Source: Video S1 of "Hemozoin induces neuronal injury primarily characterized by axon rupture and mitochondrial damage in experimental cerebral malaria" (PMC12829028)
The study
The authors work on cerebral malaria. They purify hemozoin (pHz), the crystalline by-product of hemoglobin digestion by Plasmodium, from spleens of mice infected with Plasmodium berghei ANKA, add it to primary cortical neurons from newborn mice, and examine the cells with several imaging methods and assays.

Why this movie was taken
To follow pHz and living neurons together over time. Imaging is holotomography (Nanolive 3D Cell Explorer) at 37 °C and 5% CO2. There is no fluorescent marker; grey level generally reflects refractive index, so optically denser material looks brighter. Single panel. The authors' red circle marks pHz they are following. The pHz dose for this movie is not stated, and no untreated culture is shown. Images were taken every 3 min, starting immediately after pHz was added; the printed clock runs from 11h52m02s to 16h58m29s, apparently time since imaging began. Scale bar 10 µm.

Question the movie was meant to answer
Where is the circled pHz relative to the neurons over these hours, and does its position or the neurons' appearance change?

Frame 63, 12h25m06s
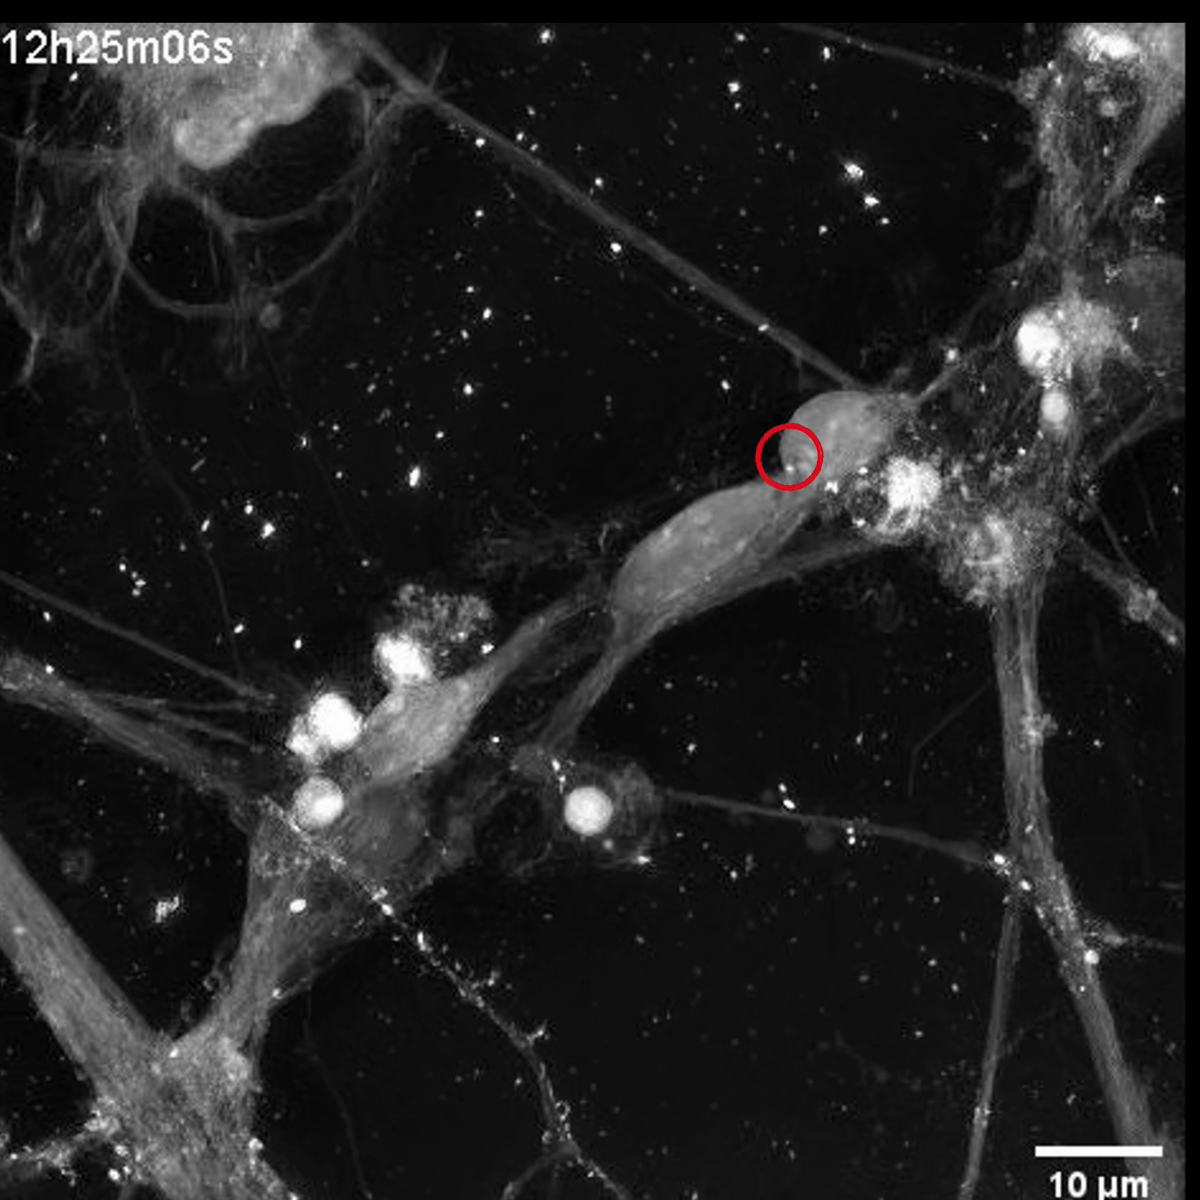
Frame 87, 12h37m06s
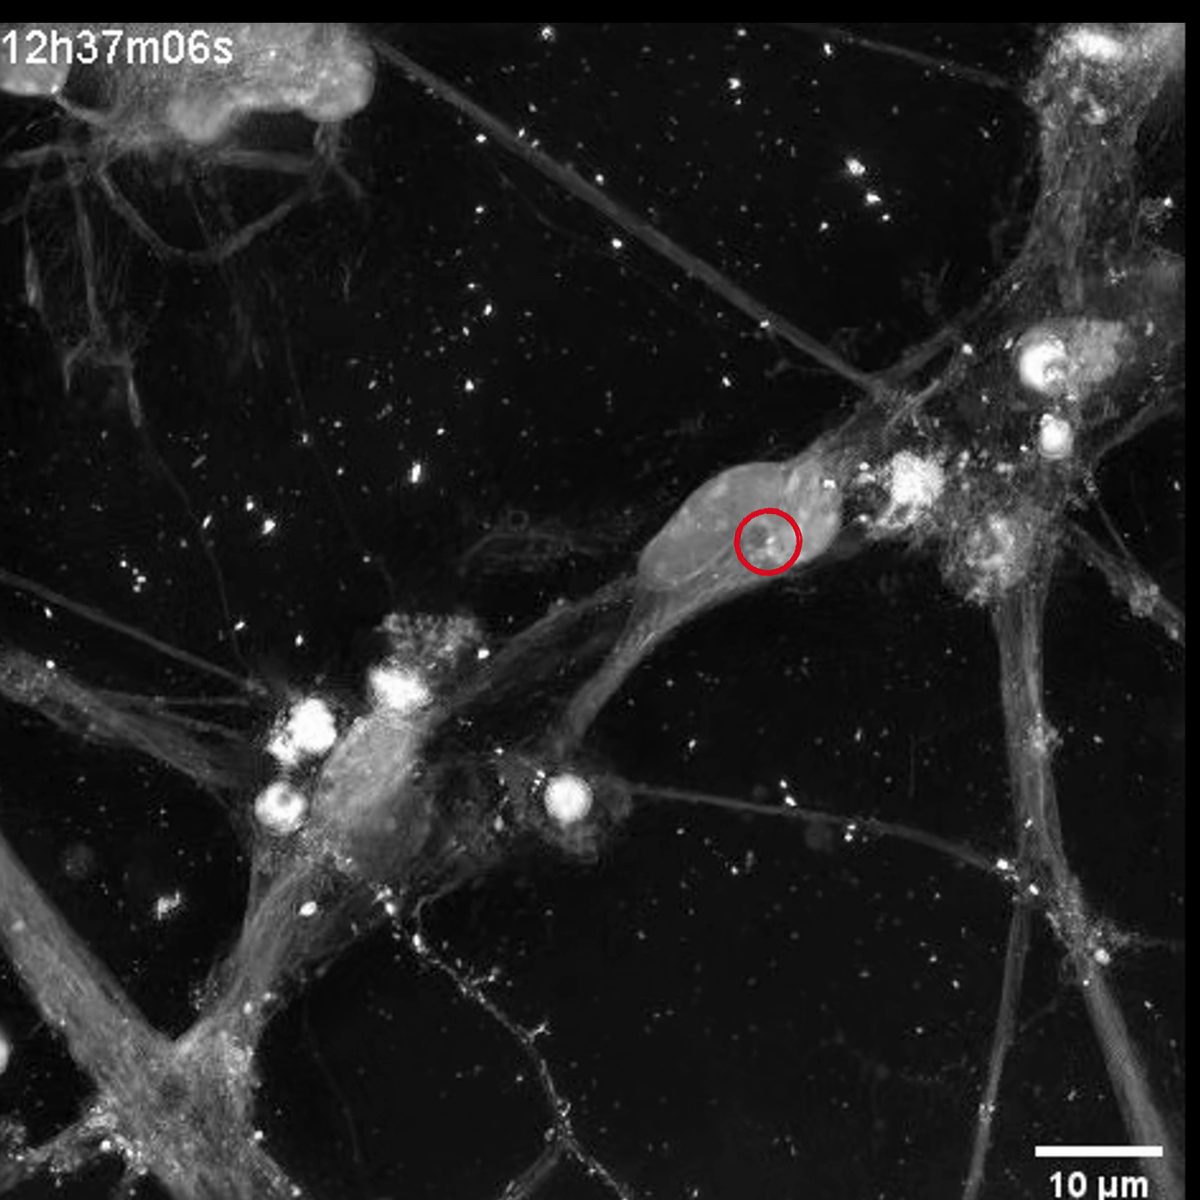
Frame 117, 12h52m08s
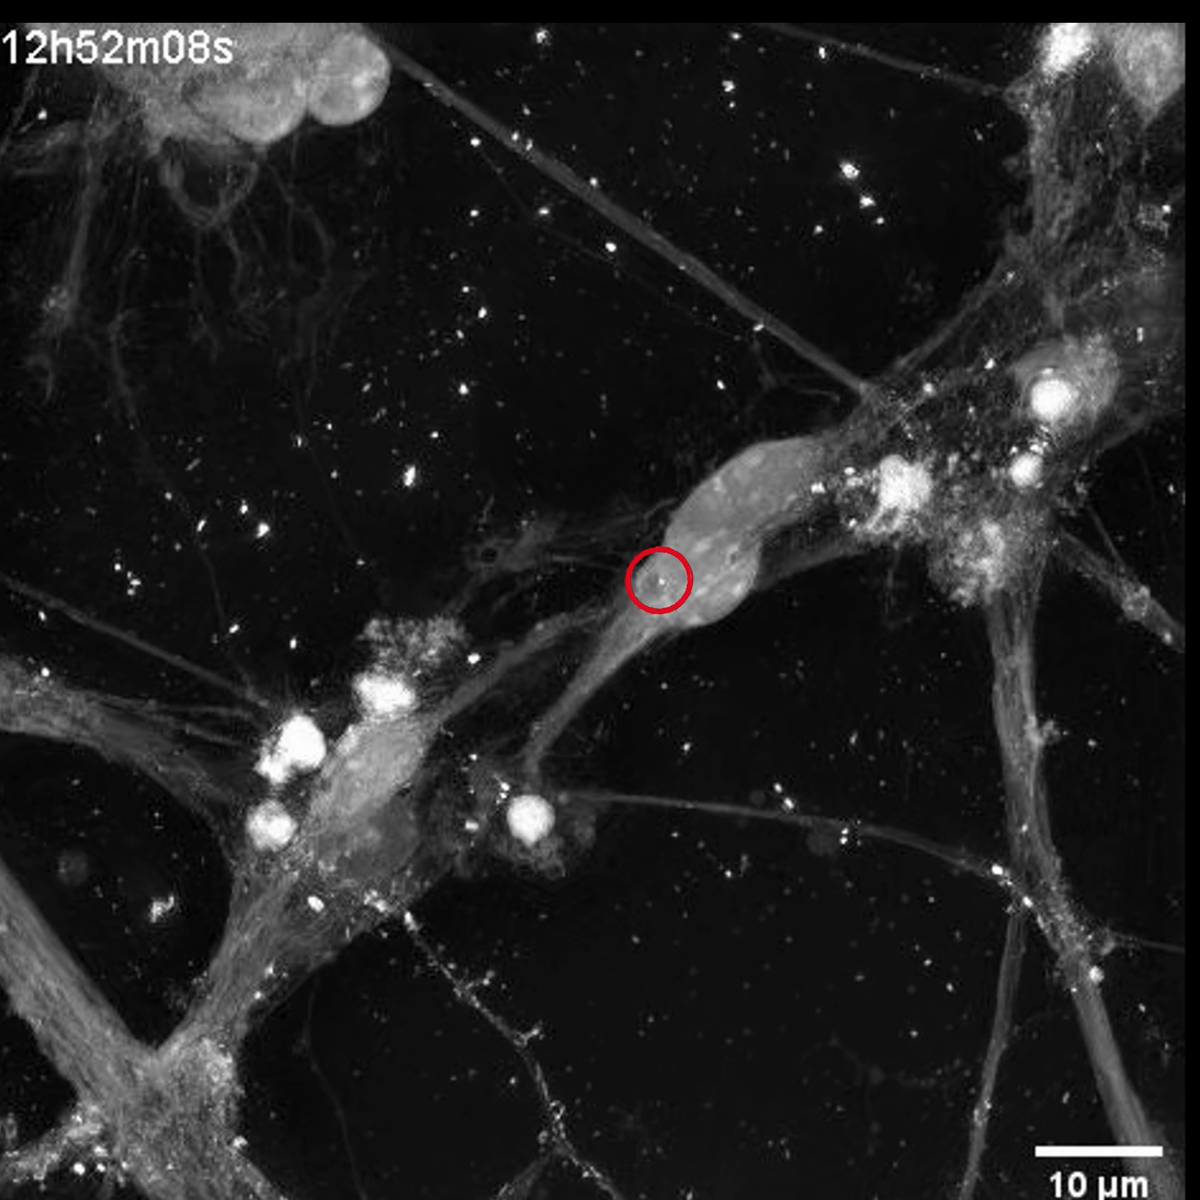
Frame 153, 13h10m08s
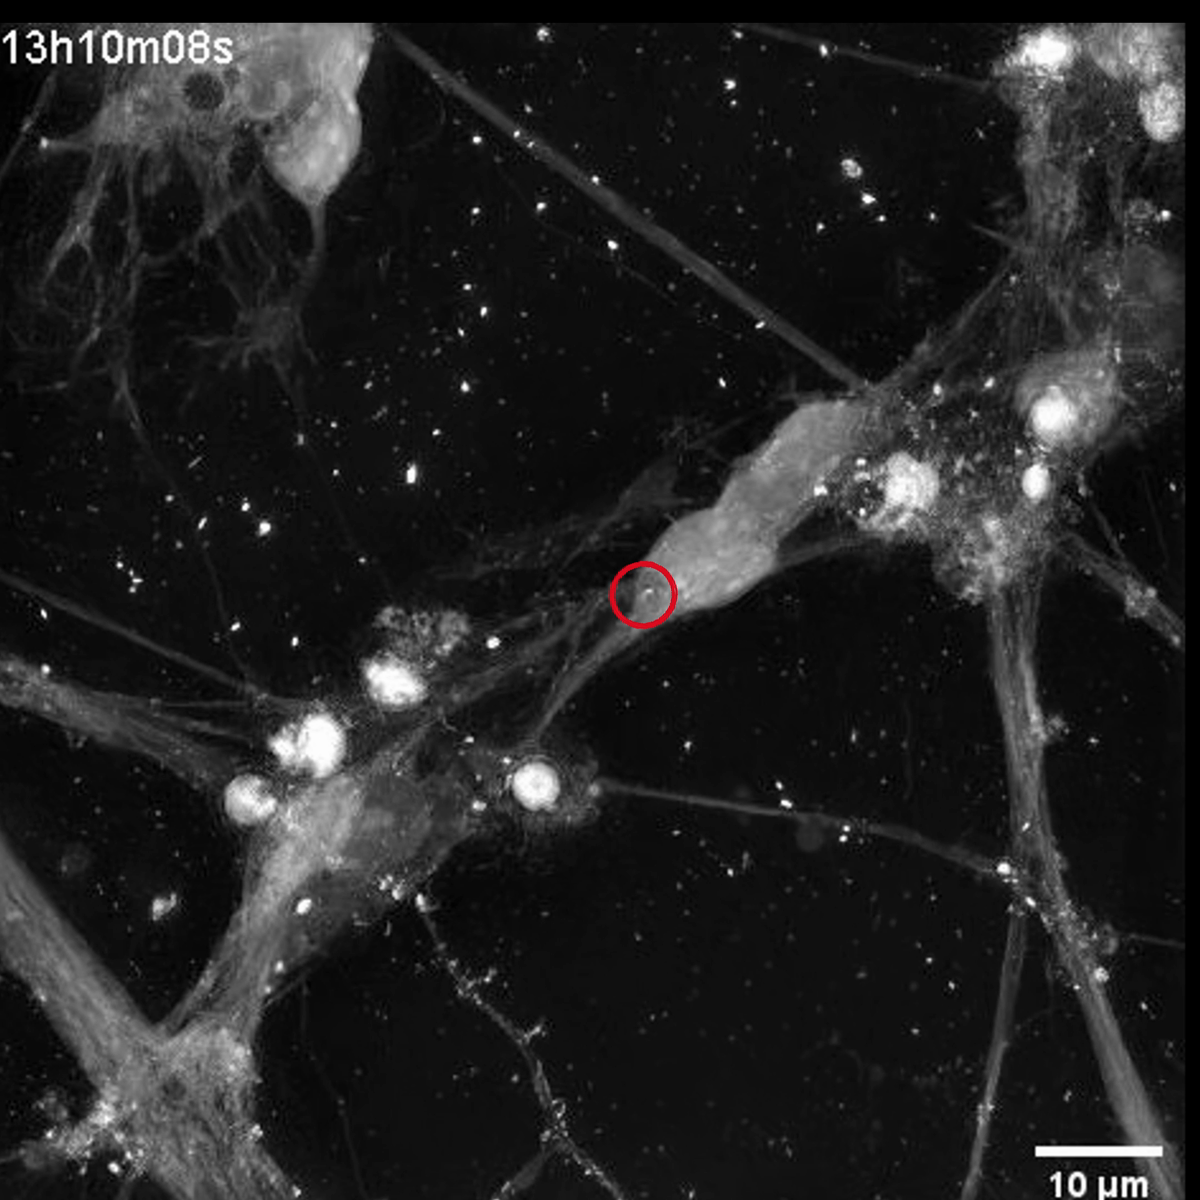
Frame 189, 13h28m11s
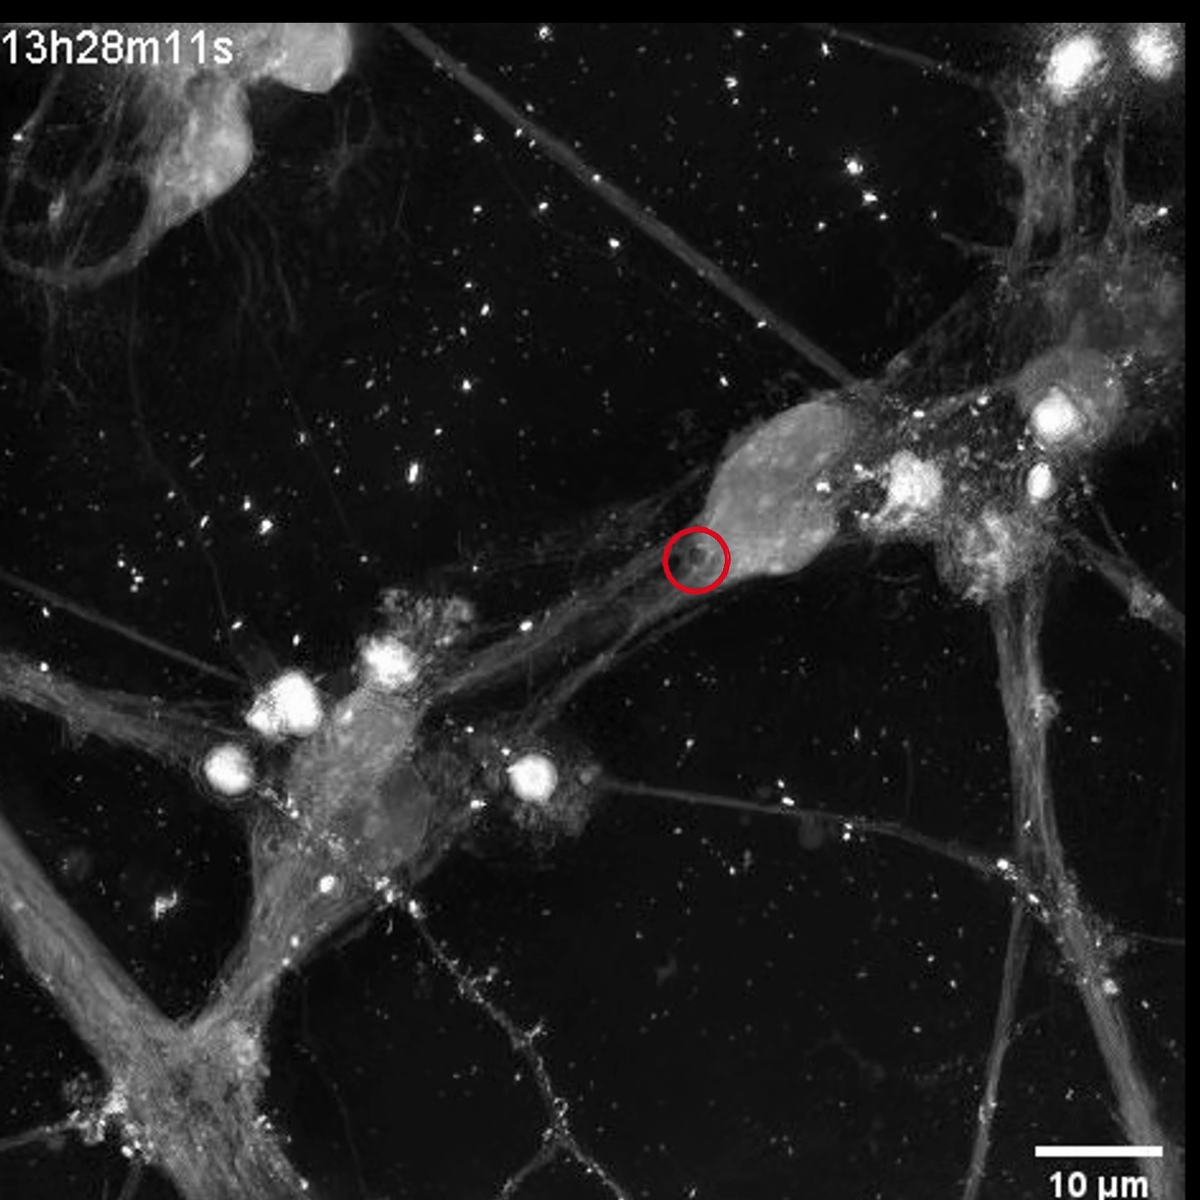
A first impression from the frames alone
The pHz stays at one fixed end of its host soma when the soma reverses, so the particle does not follow the leading side. Seen: the particle leads while the soma moves away from the granular cluster (12h19 to 12h52). It trails in the strip between the somata when the soma nearest the cluster withdraws (16h31 to 16h58). Two passings and several reversals lie between. Known: in migrating neurons, centrosome, Golgi and endocytic membranes usually sit ahead of the nucleus. Inference: either the reversals are backward sliding without repolarisation, or the particle is held by something that does not follow the leading side, such as a stable process base, an adhesion patch or trapped cytoplasm. The particle could thus act as a natural marker of cell polarity. The weak point is host identity while the somata overlap.

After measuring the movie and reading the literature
Malaria crystal keeps one side when neuron reverses
In one neuron followed for over four and a half hours, a malaria-pigment particle was on the same side of the cell body in all 29 images measured while that body slid away, back, away and back again, so it was sometimes ahead and sometimes behind.

This is one particle in one cell, without membrane, nuclear or centrosome labels and without z data, so the mechanism is untested. What can be tested is which side of the cell body the particle is on, and that holds.

I marked both central somata in 29 images spread over frames 51-609. The denser soma moved about 19 um away from the granular cluster, 12 um back, 13 um away and 7 um back. In 29 of 29 images the particle was on the side facing away from the cluster, 2.7-8.1 um from the soma centre; using the bright spot in place of the authors' circle also gives 29 of 29. It was therefore ahead in two runs and behind in two.

The weak point was host identity. The particle's position follows the denser soma (r = 0.96) and not its neighbour (r = -0.13); it changes side of the neighbour (9 images v 20). Views every 3 min through both passings show the outlines sliding past each other. Some measurements went the other way: segmentation gave the opposite side in 4 images, all where it had merged two cells, and late on the particle shifts to the soma's flank. The marking was not blind. A brightness test agrees at the particle in 29/29 images and gives only 6/29 at its mirror point, but one fixed point on the dish scored 26/29.

Of the first reader's explanations, a patch fixed to the dish is unlikely, since the particle travels with the soma. Sliding without repolarising fits but is not shown. The particle sits in a darker round patch beside the speckled body; the paper's electron micrographs show pHz in single-membrane vacuoles, so a vacuole is a fair inference. Whether it is tethered on the centrosome/Golgi side, or merely cannot pass the nucleus, is undecided.

The paper uses the movie to show uptake; Fig. 3A is a single still and the passages read do not mention reversals. Nearest in print is PMC4522564: in interneurons on N-cadherin the centrosome most often stays at one nuclear pole even when direction reverses. Others repolarise (PMC10695954). So the premise that organelles must lead is too strong, and what remains new is one example with an added crystal.

Verdict: a real, ordinary-looking behaviour in one cell. Labels, inert beads and more cells would decide whether it marks polarity.

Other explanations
1. Steric trapping (one version of the best explanation): the nucleus fills a narrow cell body, so something in the process base cannot pass it. FOR: no polarity machinery needed; the offset varies from 2.7 to 8.1 um. One other granule, on the opposite side of H at frames 473-521, moved out with it (track unreliable before and after). AGAINST: at frames 495-567 the particle lies on H's flank without passing. About as likely as active tethering.

2. Stable process base or adhesion patch fixed to the dish. AGAINST: the particle travels with the soma (step r = 0.92). 0.05.

3. Host change during an overlap. AGAINST: 3-min views through both passings show the outlines sliding past each other with the particle beside the same one. FOR leaving it open: no membrane label; segmentation fails in overlaps; brightness does not identify H (148-156 v 119-129 early, 125-138 v 109-127 later). 0.10.

4. Particle outside: stuck to H's surface or in the cleft between somata. FOR: the dark patch coincides with the cleft at frames 321-405. AGAINST cleft: at frames 105-207 it is at H's free end with L far away. Surface attachment stays open. 0.15.

5. The circle does not mark one object throughout. FOR: jumps at frames 9-33, before the measured window, and sometimes two spots. AGAINST: a spot near the circle centre throughout; the side is unchanged when the spot is used. 0.05-0.10.

6. The particle follows the leading side. Refuted in this cell: 0 side switches in 3 large reversals.

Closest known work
PMC4522564 (opened at passages) is nearest. Cortical (MGE) interneurons on pure N-cadherin continually change direction; the centrosome most often stays at the same nuclear pole even when direction reverses, in a domain with Golgi and ER vesicles. On laminin, cells in short chains glide forward and backward over small distances. Same: something at one pole keeps its side through reversals. Differs: labelled centrosome, other neurons and substrate, faster movement. Left as new: only that an added hemozoin particle does likewise, in one cortical-culture cell.

PMC10695954 (opened at passages): the opposite mode, where the centrosome selects a new process and polarity reverses.

PMC11310688 (opened at passages): granule-cell nuclei advance with frequent backward steps, opposing motors. No particle.

PMC3062553 (opened at passages): endocytic machinery in the dilation ahead of the nucleus.

PMC9658458 (opened at passages): review; reversals and backward centrosome movement after cilium loss.

PMC7017347 (abstract opening only): neutrophils take hemozoin into phagosomes and vacuoles.

Ten searches gave no paper following hemozoin against soma reversal.

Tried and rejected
Watershed of the two somata: fails by merging in overlaps and beside the third soma, 4 contrary values all from merged masks; partial check only. Telling H from L by brightness: the gap shrinks with time. Side-brightness test: fixed points score 10-26/29, so it supports but does not prove. Granule Q moves only about 4 um and does not test the question. Opposite-side granule R: automatic tracking jumps to other granules, usable only at frames 473-521. Leading v trailing offset (p = 0.006): kept as a hint, because serial points from one cell make the p value too optimistic.

